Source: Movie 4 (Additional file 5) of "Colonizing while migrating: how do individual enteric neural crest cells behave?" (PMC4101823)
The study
The authors film enteric neural crest-derived cells (ENCCs), the migrating precursors of the gut's nervous system, in explants of embryonic mouse gut. They follow individual cells to learn how a population that moves along the gut also populates the regions it passes through.

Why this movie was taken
It is a higher-magnification view of ENCC shape, processes and cell contacts. All ENCCs in Ednrb-hKikGR mice carry KikGR, a protein that changes from green to red when exposed to violet light. The red/orange cell is the daughter of a cell photoconverted while dividing; its nucleus is red and its cytoplasm orange because new green protein has been made since. Other ENCCs are mainly green. Single panel, projected confocal z-series, 40x objective, caudal (toward the anal end) to the right. Images 2.5 min apart; the caption gives both five and two hours, but 42 frames fit just under two hours. No clock or scale bar. Age and gut region are not stated for this movie; most experiments used E12.5 colon. Spontaneous muscle contractions shift the image between frames.

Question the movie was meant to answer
How do individual ENCCs extend processes, and how do they interact with other ENCCs?

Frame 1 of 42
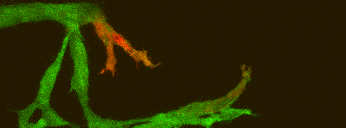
Enteric neural crest-derived cells (ENCCs) are colonizing the gut wall here as a network of connected strands, with the photoconverted daughter cell at the caudal end of one strand. In other work, ENCCs advance mainly in chains: GDNF acting through RET supports their migration, endothelin-3 acting through Ednrb keeps them proliferative and delays differentiation, and adhesion between ENCCs aids migration (PMC11623925, PMC12876838, PMC3725693). The unlabelled spaces are not empty. They contain mesenchyme and matrix that the cells must probe and crawl through.

Converted KikGR sets this forked profile apart from neighbours it would otherwise merge with, so the movie can test how it chooses among its processes and contacts. Conversion during division should mark two sisters, so one outline need not be one cell. Its rear still abuts the strand, while its body forks into two processes. The more caudal branch holds a probable nucleus near its base, marked by concentrated converted protein, and tapers to a fine, bent filopodium; the other ends in a small splay of filopodia. Both tips appear free, so the cell is probably exploring before committing to a direction.

Across the gap, a second cell with weaker converted signal reaches out from another strand with a forked tip. It may be related to the first cell, but one frame cannot show this. Elsewhere, slender unconverted cells bridge the strands.

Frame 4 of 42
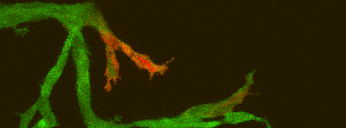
The converted cell is committing its body to the caudal branch, while the second branch keeps exploring. Over about 7.5 minutes its nucleus travels from near the fork almost to the caudal tip, covering more ground than the tip itself, and the branch narrows behind it. The surrounding strands barely shift, so muscle contraction does not explain this. It resembles nucleokinesis in other migrating cells, where actomyosin and microtubules carry the nucleus into an established leading process; that machinery is a guess here.

The other branch is not retracted: it lengthens and its filopodia are replaced within single 2.5-minute intervals. From the second frame on, a core with little converted protein enters it from the fork, enclosed by a converted rim. Converted signal also lies between the core and the parent strand, so the core looks like an island rather than a follower's process. It could be a separate cell's body holding less converted protein, or an unconverted body overlapping in the projection. The branch may therefore not belong to the same cell as the caudal one.

Across the gap, the weakly converted signal withdraws from the tip while an unconverted process takes that tip over, and a small converted prong buds on its caudal side. The brighter unconverted neighbour extends a thin caudal process.

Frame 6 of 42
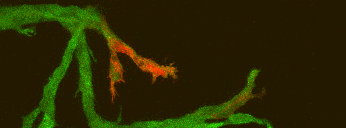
The converted signal keeps advancing caudally, more slowly, while probing continues in two directions. The front concentration covers under a third of its previous distance, and the whole network's caudal drift explains roughly a third of that. The tip gains little beyond the drift. There the single filopodium gives way to a broader fringe of short ones, suggesting that actin-rich protrusion now samples a wider front.

The other branch does the reverse: its splayed end narrows into one long filopodium reaching toward the neighbouring strand. That strand raises a fine process from a short tuft, and by now the two tips nearly meet, though no contact is visible. This could be mutual attraction or chance encounter between constantly probing filopodia. Unconverted strand cells also sprout thin lateral processes within one interval, so exploration is not confined to chain ends.

Converted protein is now also strong at the fork, and this second concentration moves caudally by about as much as the front one. The caudal concentration may therefore not be the only nucleus: a second body is probably following the first.

Across the gap, converted signal fills only the caudal prong, so that fork is probably two overlapping cells.

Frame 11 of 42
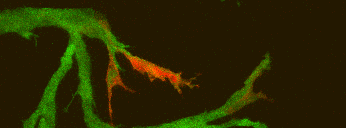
The converted cell mass is now truly advancing: the bright body at the fork slides caudally along the branch and closes on the one ahead, while the leading tip moves on by a similar distance. The strands behind hardly shift, so tissue drift cannot explain this. The vacated rear thins to a narrow link. A small gap between the two bodies closes as they meet, so these may be two sister cells moving in tandem, or one cell gathering its cytoplasm forward.

Unconverted ENCCs sprout short processes at the fork along both branches, probably using them as substrate.

The other branch's filopodium steadily lengthens into a fine process that now reaches the neighbouring strand. That strand's own process bends and disappears first, which weakens mutual attraction. Contact is likely, though projection could hide a separation in depth. A second filopodium extends caudally.

Across the gap, the unconverted prong lengthens, and converted signal now spreads along its lower half too, so the weakly converted cell is probably extending into both prongs.

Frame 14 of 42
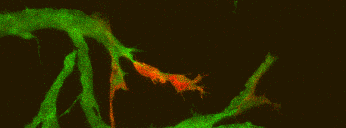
The converted mass has loosened its own tether to the strand, yet unconverted neighbours keep it connected. Its rear link of converted signal fades as the rear body draws forward, and by now an unconverted process meets that rear. Unconverted cytoplasm now also separates the mass from the converted signal of the other branch, so these are probably different cells. Unconverted ENCCs thicken at the fork and also send a separate spike caudally, so followers are probably using both the cell's surface and the surrounding matrix. Net advance is modest, partly shared with tissue drift.

The mass also narrows at a waist, with strong converted signal on both sides. This favours two cells in tandem, though one cell with its nucleus moved forward could look similar. At the front, the fringe resolves into two stubby prongs.

On the other branch, the caudal filopodium shortens while the process touching the neighbouring strand persists and thickens, perhaps stabilized by contact. Elsewhere, one unconverted strand narrows at its junction until its blunt end clings by a point. Lower down, a lateral process from the adjacent strand lengthens until it just reaches the same strand's side, so one link forms as another fails.

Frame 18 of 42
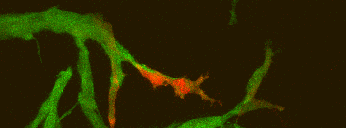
Unconverted ENCCs are now advancing along the converted mass, supporting the idea that followers use it as a substrate. The free spike at the fork withdraws within about five minutes, while an unconverted process spreads along one flank of the rear converted body and reaches the waist. The follower has probably favoured cell contact over open matrix, though depth overlap could exaggerate that contact.

The front body barely advances, but the rear one closes up behind it. The more caudal front prong lengthens toward the strand across the gap without touching it, so protrusion is outpacing body movement.

On the other branch, the caudal side process collapses early, then the process leading to the neighbouring strand thickens as converted signal fills it. Cytoplasm, perhaps a cell body, is probably moving into the contact-making process.

The blunt unconverted strand end comes free and steadily retracts. The strand is not isolated, because the lateral process from the adjacent strand keeps its contact lower down and straightens, probably a replacement link. Elsewhere, another ENCC's process lengthens into the open space.

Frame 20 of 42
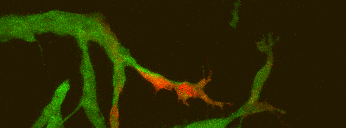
Along the other branch, a converted cell body is probably moving into the neighbouring strand through the process that made contact earlier. Converted signal that filled much of the branch's length draws away from the fork and gathers into a compact spindle by the strand, too far to be tissue drift. Unconverted cytoplasm and a thin converted streak remain behind it. This strengthens the cell-body reading, and the route fits a filopodial contact maturing into a path for migration, as an ENCC leaves one strand for another.

The paired converted bodies move little beyond the tissue drift. Their caudal front prong first loses its fine tip, then extends sharply within one interval toward the strand across the gap, while the other prong sprouts filopodia. Across that gap, the unconverted prong opens from a narrow end into a splayed, growth-cone-like tip, so its cell is probably sampling new directions.

The detached strand end retracts early, then barely moves relative to its surroundings.

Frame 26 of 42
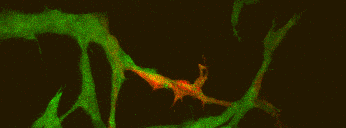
The converted pair has now probably bridged the gap to the strand across it. The caudal front prong first blunts and pauses, then extends within about five minutes until it reaches the strand, and becomes straight, slender and smooth. Contact may have stabilized it and put it under tension, though projection could hide a depth gap. The bodies have not followed: the other front prong persists and new short processes sprout behind, so contact has not ended exploration. Unconverted cytoplasm bulges from the fork over the rear body and also appears at the waist between the two bodies, so a follower is probably still advancing.

The converted spindle on the other branch continues toward the neighbouring strand and leaves view, trailing a thin link.

Across the gap, the unconverted prong's splay resolves into one main process, and cytoplasm bulk then shifts toward its tip. That cell is probably committing to a direction.

The detached strand end narrows abruptly and raises transient filopodia as it withdraws further, while the adjacent strand's lateral process, still joined to its side, thickens. The strand therefore probably exchanges one link for another.

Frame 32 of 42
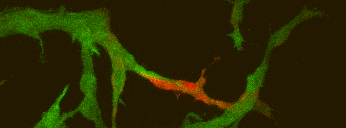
The converted pair is now moving its cytoplasm into the bridge it built, so contact is probably becoming a migration route. The bridge thickens and its converted signal reaches along the near edge of the far strand. Short processes beneath the pair withdraw, and the two bodies merge into one smooth outline. The remaining side prong thins but sends out a fine filopodium, so exploration has narrowed rather than stopped. The bodies advance only modestly; protrusion and filling still lead.

Followers use both routes from the fork. Unconverted cytoplasm extends over the pair's narrowing rear, while another unconverted bulge swells into the other branch, flanked by thin converted streaks. That is probably a cell body following the earlier emigrant.

Across the gap, the committed prong carries its bulk outward on a thinning stalk. A spike behind it becomes a blunt bulge advancing along that stalk, probably a second cell following. Another unconverted process in the gap branches at its tip, then advances and thickens.

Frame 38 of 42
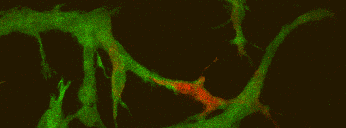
The converted pair is now moving its bodies, not just cytoplasm, into the bridge. The front concentration of converted protein, probably a nucleus, first sits at the base of the side prong, then deforms and slips into the bridge within about five minutes; the rear one closes up to the junction. Two bodies moving in sequence strengthens the tandem-cell reading. The side prong shrinks to a stub trailing a thin, beaded filopodium, so the losing branch is probably being withdrawn after the nucleus chose. The bridge also sprouts a side process that appears to reach the far strand, adding a second foothold.

Unconverted followers extend along both flanks of the thinning rear, one almost to the stub, consistent with using the pair as substrate. The bulge in the other branch hardly advances.

Across the gap, the two bulges smooth into an even strand. The branched unconverted process sends long filopodia toward it, and weakly converted signal reaches its tip. The detached strand end now splays, resuming exploration rather than simply retracting.

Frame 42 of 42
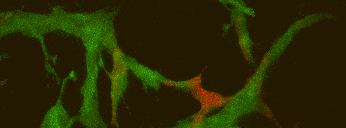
The converted pair now gathers its bodies into the bridge and settles against the far strand, so the contact has probably become their migration route. The rear concentration of converted protein, probably a nucleus, slides past the side prong and joins the front one within about five minutes, leaving a thin tail. With no boundary left between them, two tandem cells remains likely but unproven. The side prong tapers as its filopodium shortens, while the second foothold fills and converted signal lengthens along the far strand, suggesting that exploration now follows cells rather than open matrix.

An unconverted bulge advances behind the thinning tail, with thin cytoplasm reaching the prong: a follower's body is probably moving up along the pair.

Across the gap, the branched process replaces its filopodia with a smooth, weakly converted tip and nears the far strand. The detached strand end meets a thin process hanging from the parent strand: their filopodia appear to touch within one interval, and one soon spans almost to the base of the detached end's splay. By now that long filopodium has gone, the end is a stalk with a tufted tip, and the hanging process, which has branched, lies just short of it. The contact was probably brief, though depth could hide a separation.

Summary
ENCCs colonize the gut as a remodelling network: cells probe the gaps with short-lived filopodia, keep some contacts, move along them and leave paths for followers. Early on (0–15 min) the converted profile explored through two branches while two concentrations of converted protein, probably nuclei of cells in tandem, moved into the caudal one. By 25 min the other branch's filopodium probably touched a neighbouring strand. It thickened by 42.5 min, and a converted spindle, probably another cell's body, moved through it at about 45–62 min. The caudal branch repeated the sequence: its bodies advanced by 25 min, one front prong reached the strand across the gap by about 60 min, cytoplasm filled that bridge by 77 min, and the concentrated converted protein entered it at about 87–100 min while the competing prong shrank. Unconverted ENCCs spread along the converted cells from about 35 min, and a bulky follower lay behind their thin tail at the end. Meanwhile another strand lost one link at about 32–37 min, just as a lateral process from the adjacent strand reached its side; its free end withdrew and later resumed probing.

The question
ENCCs extend several processes at once, renewing filopodia within 2.5-minute intervals and keeping only some. Protrusion leads, apparent contact follows, then the process fills and the body moves in (frames 11–42). Processes also arise along strands, so probing is not confined to chain ends. ENCCs interact by touching other strands, crossing between them and using one another's surfaces as probable substrate (frames 11–18, 32–42). The movie answers partly. Behaviour is clear, but projection hides depth, unconverted boundaries merge, and the number of converted cells is uncertain. The background describes one daughter, yet the converted link at the fork is almost lost by about 30 min and the spindle leaves without the pair, so at least two converted cells, probably three, are present. Two examples cannot show that contact causes stabilization.

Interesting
First, the losing prong shrank as the concentrated converted protein entered the bridge (frames 32–42). Nuclear position may settle which process survives, or contact may pull both in. I am moderately sure of the order, not the cause. A nuclear reporter with membrane label would also resolve cell number; laser cutting the bridge before entry would test whether the other prong recovers.

Second, a free follower spike withdrew while follower cytoplasm spread along the converted cells (frames 14–18, 42). ENCC surfaces may be favoured over matrix, perhaps through adhesion molecules; in other work, loss of N-cadherin or L1CAM delays ENCC migration (PMC3725693). I am moderately sure of the path, unsure of preference. Mosaic adhesion loss or ablating the converted cells would test this.

Third, a strand exchanged links: a lateral process reached its side as its blunt end came free (frames 14–16) and stayed attached. Much later the free end's filopodia appeared to touch a process hanging from the parent strand, then parted (frames 39–42). Lost links may be actively replaced, or this is chance probing; I am fairly sure of the exchange, not of any coordination. Longer imaging after laser severing, compared with random encounter rates, would distinguish them.

